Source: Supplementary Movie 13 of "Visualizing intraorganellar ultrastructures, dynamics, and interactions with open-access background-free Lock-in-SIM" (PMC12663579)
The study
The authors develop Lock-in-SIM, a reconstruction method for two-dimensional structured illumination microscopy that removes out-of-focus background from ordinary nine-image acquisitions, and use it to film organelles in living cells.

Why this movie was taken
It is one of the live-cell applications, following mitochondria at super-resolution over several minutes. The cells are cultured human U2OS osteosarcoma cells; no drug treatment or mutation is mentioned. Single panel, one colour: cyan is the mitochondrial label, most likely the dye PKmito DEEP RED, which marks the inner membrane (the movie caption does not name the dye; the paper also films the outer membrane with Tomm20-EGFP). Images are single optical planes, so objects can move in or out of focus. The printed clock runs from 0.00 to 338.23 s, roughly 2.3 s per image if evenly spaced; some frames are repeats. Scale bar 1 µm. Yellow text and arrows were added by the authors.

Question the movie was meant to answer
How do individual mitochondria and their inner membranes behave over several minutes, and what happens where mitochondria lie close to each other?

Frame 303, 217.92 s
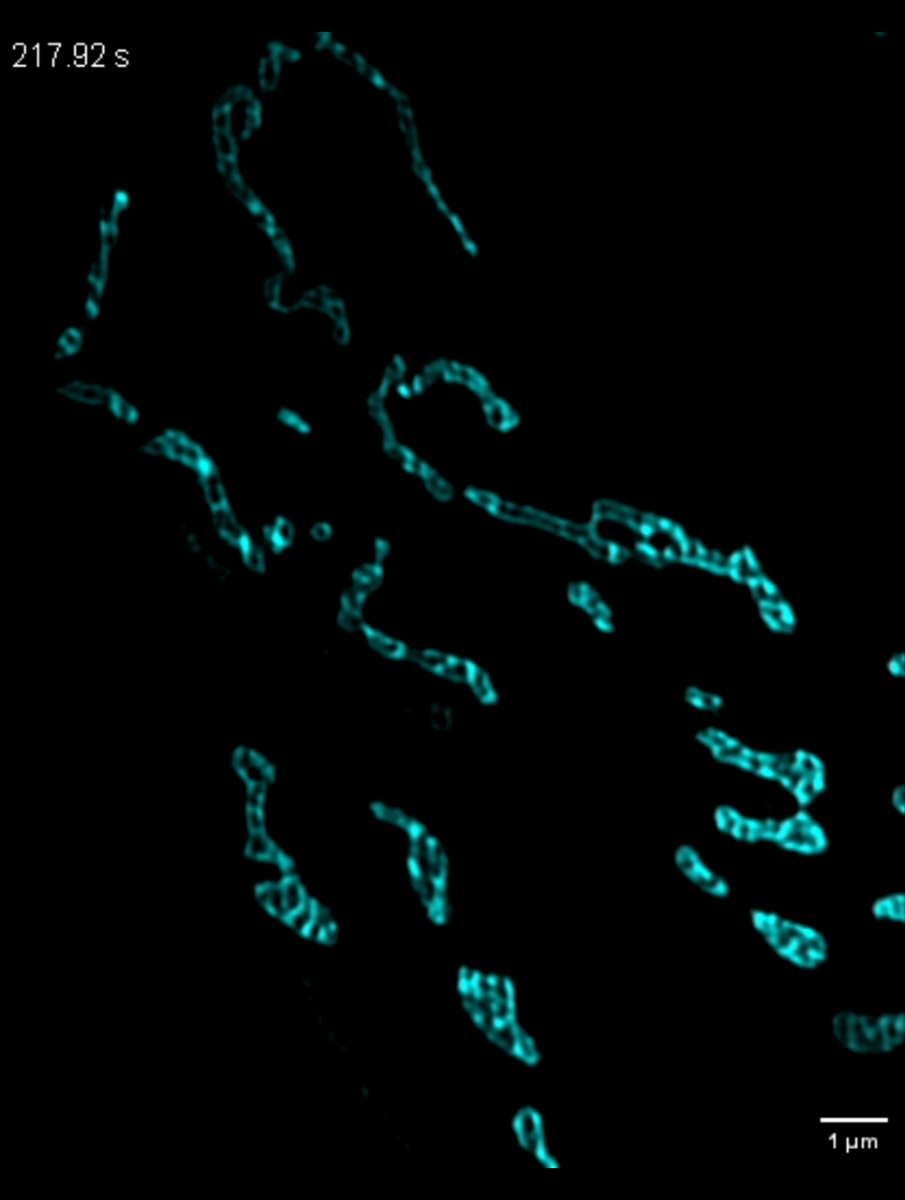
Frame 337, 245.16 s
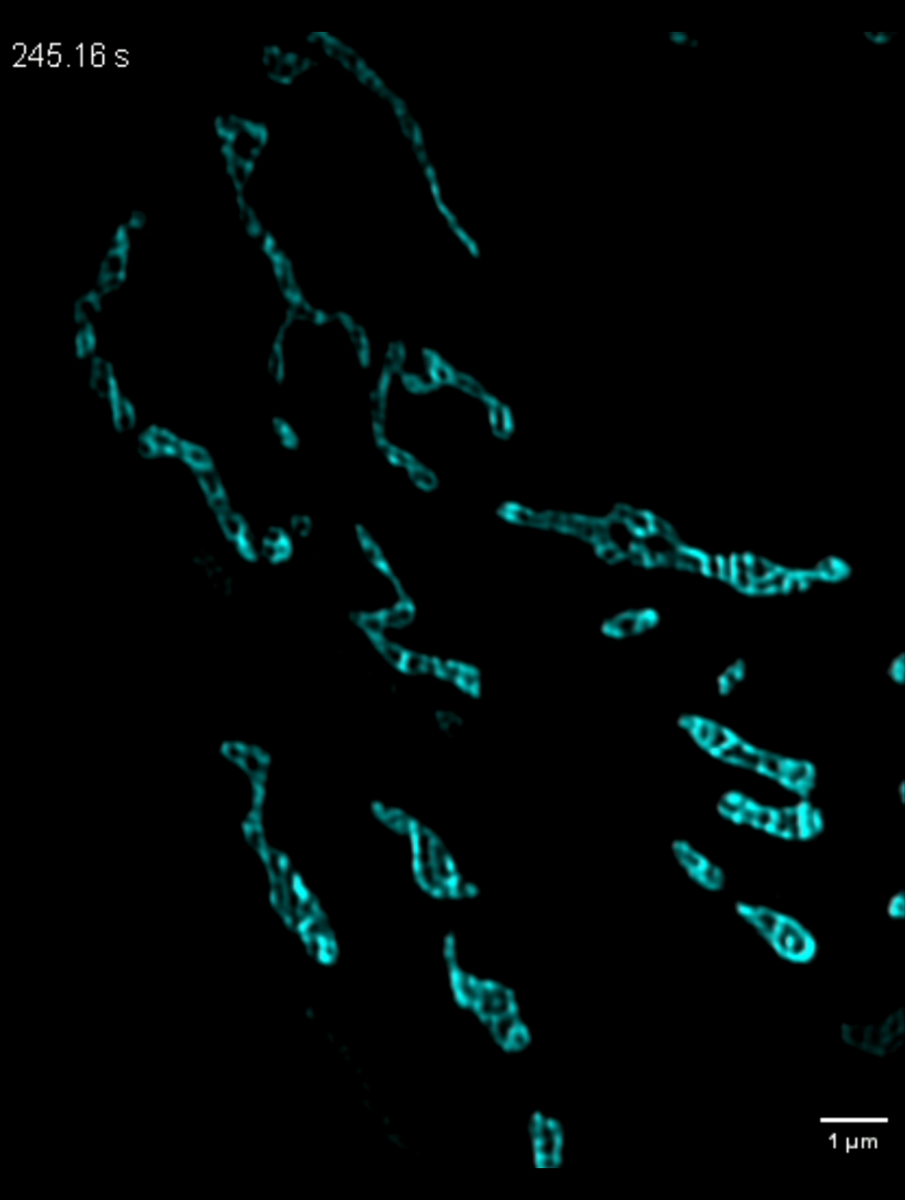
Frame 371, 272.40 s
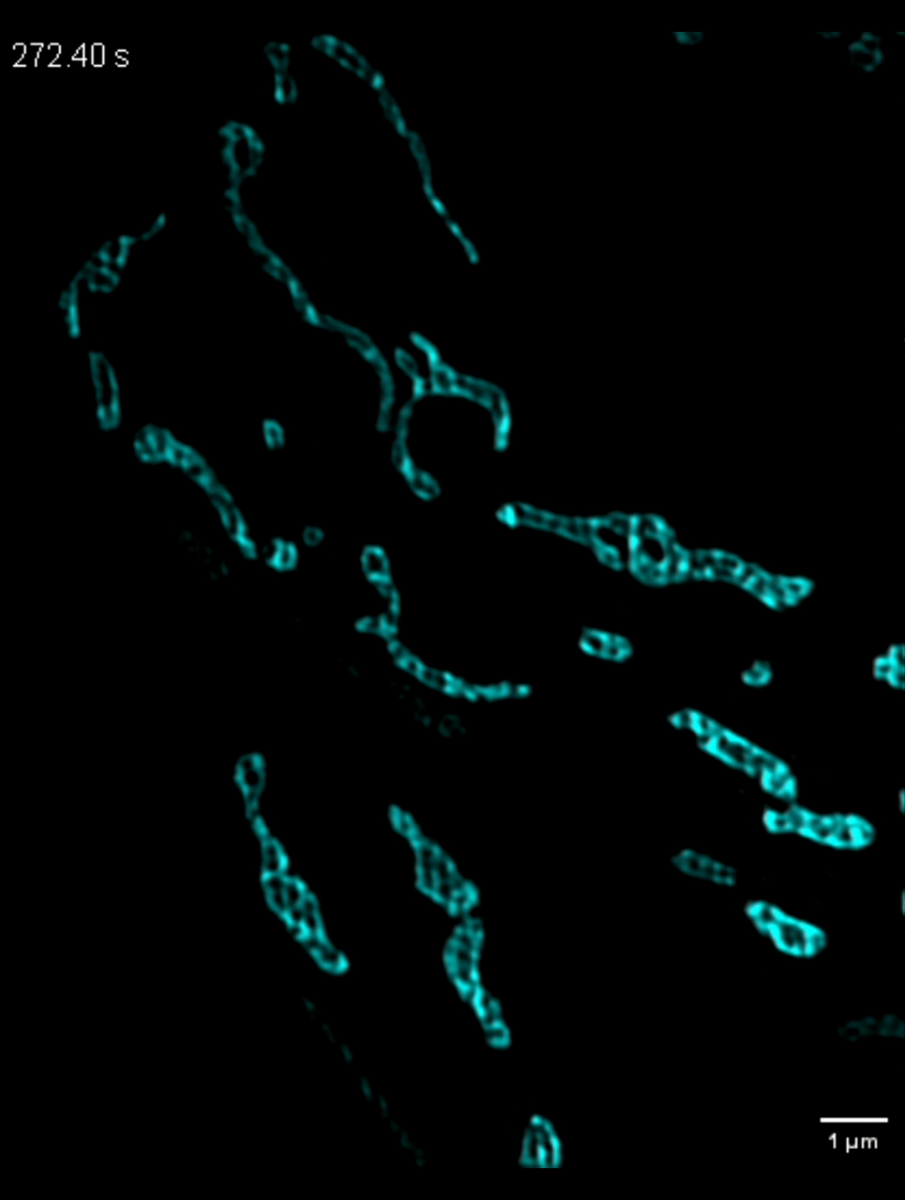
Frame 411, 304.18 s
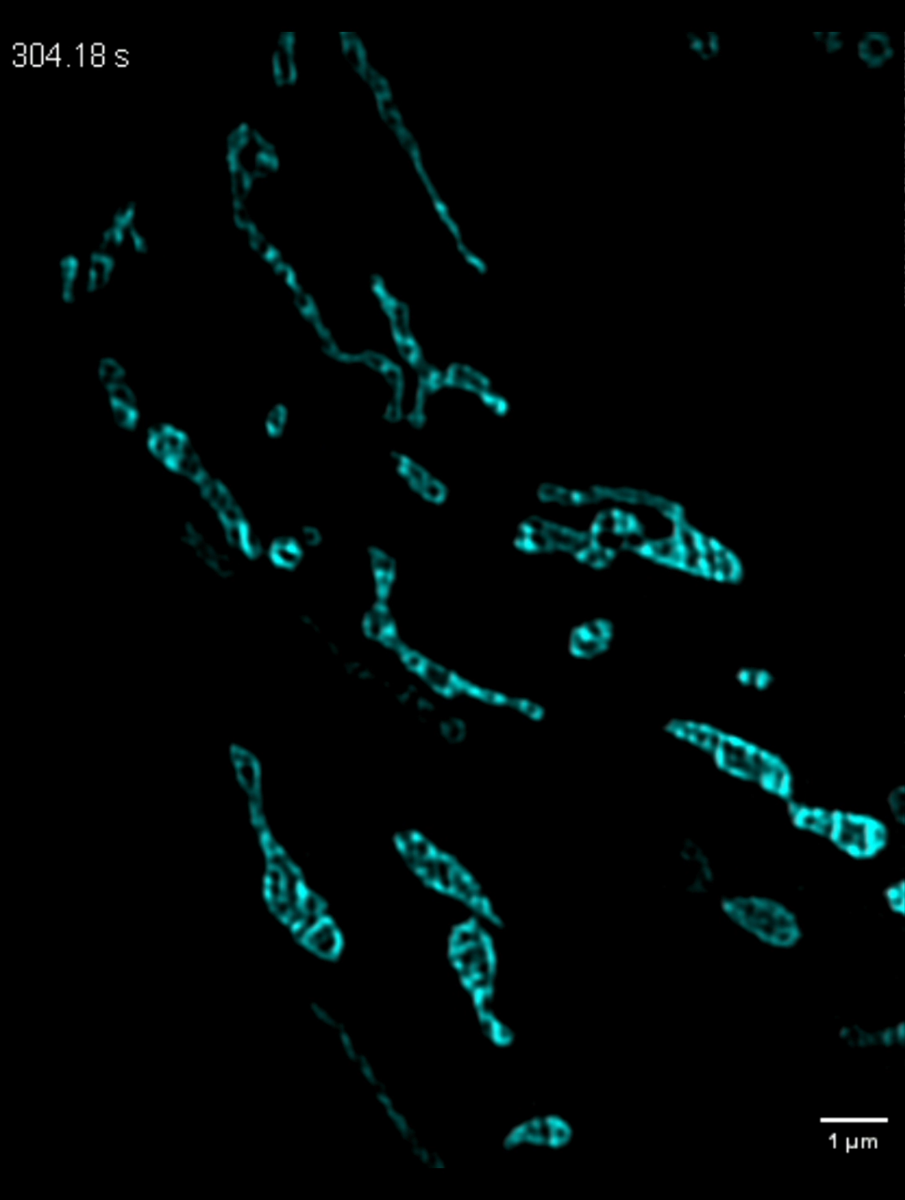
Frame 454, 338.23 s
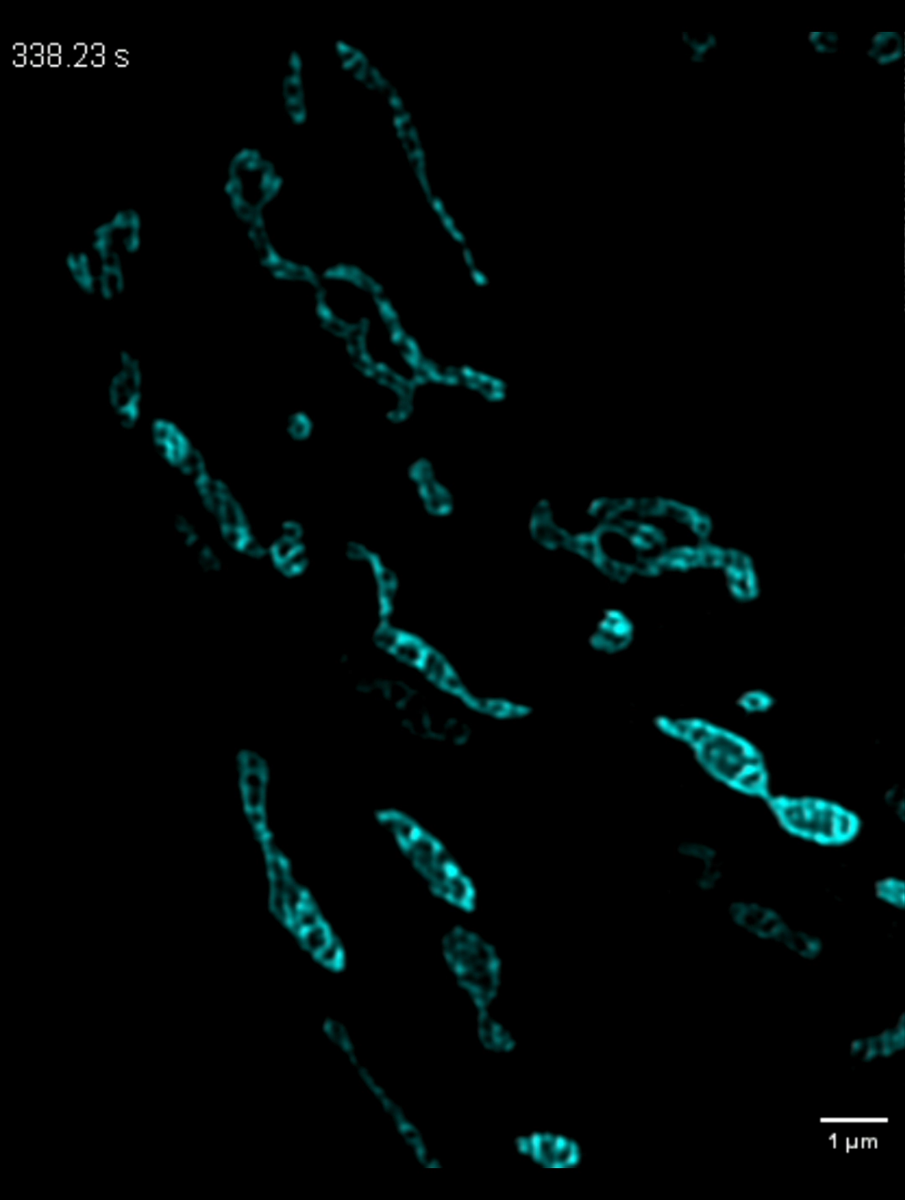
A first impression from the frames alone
A fine inner-membrane-labelled neck survives while its attachment moves almost 1 µm along one partner. Seen: the lower partner slides lengthwise past the upper one, mostly at 254-281 s, while a fine bridge remains. The contact moves from near one end of the lower partner to its opposite end. Label lies in the bridge, which disfavours a purely protein tether, although blur from the two tips could fill it. Inference: either a junction of fused membranes slides, like a mobile three-way junction, or a tether migrates. A division arrested at a fixed constriction would not be expected to move this way.

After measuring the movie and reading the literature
Fine mitochondrial link slides along one partner
In one pair of mitochondria in one living human cell, a thin link shifted about 0.9-1.1 µm along one partner, from near one of its ends to the other, while that partner's inner folds stayed in place; whether the two share fused membranes was not tested.

What cannot be settled comes first. One inner-membrane colour in one plane cannot show whether these two mitochondria share fused membranes or matrix, or what moves them. This is one event, in one pair, in one cell.

What is seen is a link that travels. After removing repeated frames, I followed the contact along the lower partner. Between 250 and 277 s it moved from 1.19 to 0.31 µm from the left end; one further step of 0.23 µm, in which the side arm vanished, took it to 0.08 µm. Body length stayed at 1.69 ± 0.03 µm. In the image the contact hardly moved; the body slid past it. Cristae stayed in register with the body, not the contact, in 12 of 12 consecutive pairs, and 9 of 11 at two-image lag. The last step is not covered by that test.

Is the neck membrane? During the slide its faintest point is brighter than the blur of a single free edge in 14 of 14 images, but on the strictest test only 5 of 14 pass. Frame 354, where it spans 0.25 µm, is the clearest. Before and after the slide the evidence is weaker: 9 of 17 and 18 of 26 images pass the single-edge test. The neck is nearly dark at frame 368, so a brief break is possible. A trial control using other gaps in the movie was not valid, because many lie within single mitochondria, and it showed that such brightness is not unusual.

The pair begins as a broad four-armed junction and ends end to end. The simplest reading, an inference, is a mobile membrane junction that slides until its side arm is used up. A protrusion held by a sliding outer-membrane tether remains possible; at frames 354-357 the faintest point lies at the lower body's surface. A division arrested at a fixed site does not describe the slide.

The paper partly has this. Supplementary Fig. 33a prints the same pair with the link near opposite ends of the lower partner, and Fig. 5b captions movement along a partner in another pair. Supplementary Figs. 32, 34 and 35 do not treat this link. No measurement was found. Neither mitochondrial movie viewed shows another case.

Branch points sliding along mitochondrial tubules are already counted in Crithidia. What is left is one measured case in a human cell, of a thin neck passing resolved cristae. A matrix-mixing test with a separate outer-membrane label would decide its nature.

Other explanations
(a) A membrane protrusion of the upper partner held to the lower by an outer-membrane tether that slides (about 0.27). For: neck drawn from the upper tip at frames 345-354, weakest point at the lower surface at 354-357. Against: points on both partners at other times, early broad joint. Not decidable here.
(b) Detachment and re-attachment in steps (about 0.1). For: near-dark frame 368, weak 377, 0.23 µm final step. Against: contact position advances smoothly across frame 368, where the neck is still above edge blur (24 against p95 10).
(c) Overhang shortening or membrane flow without sliding (below 0.05 for 250-277 s): length and area conserved, cristae stay with the body in 12 of 12 pairs. For the last step alone, absorption of the remaining side arm is possible and the cristae test does not cover it.
(d) Blur filling a gap: disfavoured during the slide (14 of 14 above single-edge blur), not excluded image by image (5 of 14 on the strictest test), and not excluded in many images before and after. Lock-in background suppression may alter faint intensities.
(e) Division arrested at a fixed constriction: does not describe 250-277 s, because the site moves; the later end-to-end neck could still be a fission intermediate.

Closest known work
Nearest opened paper outside the source: PMC6310254: branch points migrate along mitochondrial tubules in Crithidia, sliding 2.8 times per 30 min. Same kind of event; differs in organism, label, lack of cristae, and in being branches of one mitochondrion. Left as new: one measured case in a human cell, of a thin neck, against cristae as fiducials.
PMC12663579 (source, opened): same pair in stills; movement along a partner captioned for another pair; no measurement found.
PMC10998583 (opened): force-drawn thin tubules and tail-autotomy fission, including U2OS; no attachment sliding in the passages read.
PMC6513570 (opened): static nanotunnels in 3D EM.
PMC4332397 (opened): inter-mitochondrial junctions; no sliding in the passages read.
PMC3359327 (opened): paired fusion-fission; no junction movement in the passages read.
PMC7478960 (search result only): dynamic tubulation.
PMC2776100, PMC4650629, PMC276168: recalled leads, not available to open, so prior description in mammalian or yeast cells is not excluded.

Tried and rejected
Overhang shortening (length and area conserved). Drift (contact and body move in opposite directions). Repeated frames counted as persistence (distinct images only). Free-window texture shift: noisy, replaced by a fixed comparison with an opposite-shift control. Arm lengths before 205 s: unreliable, caption overlap and ambiguous split. FWHM at frames 354 and 357: failed, 24 px. An attempted null of 868 gaps elsewhere in the movie gave bridge values as high as this neck (median 53-71; 95th percentile 82-89); it is not a valid unlinked control because many gaps are dim stretches inside single mitochondria, but it means brightness alone does not mark the neck as unusual. A true unlinked control pair at the same distance was not found.

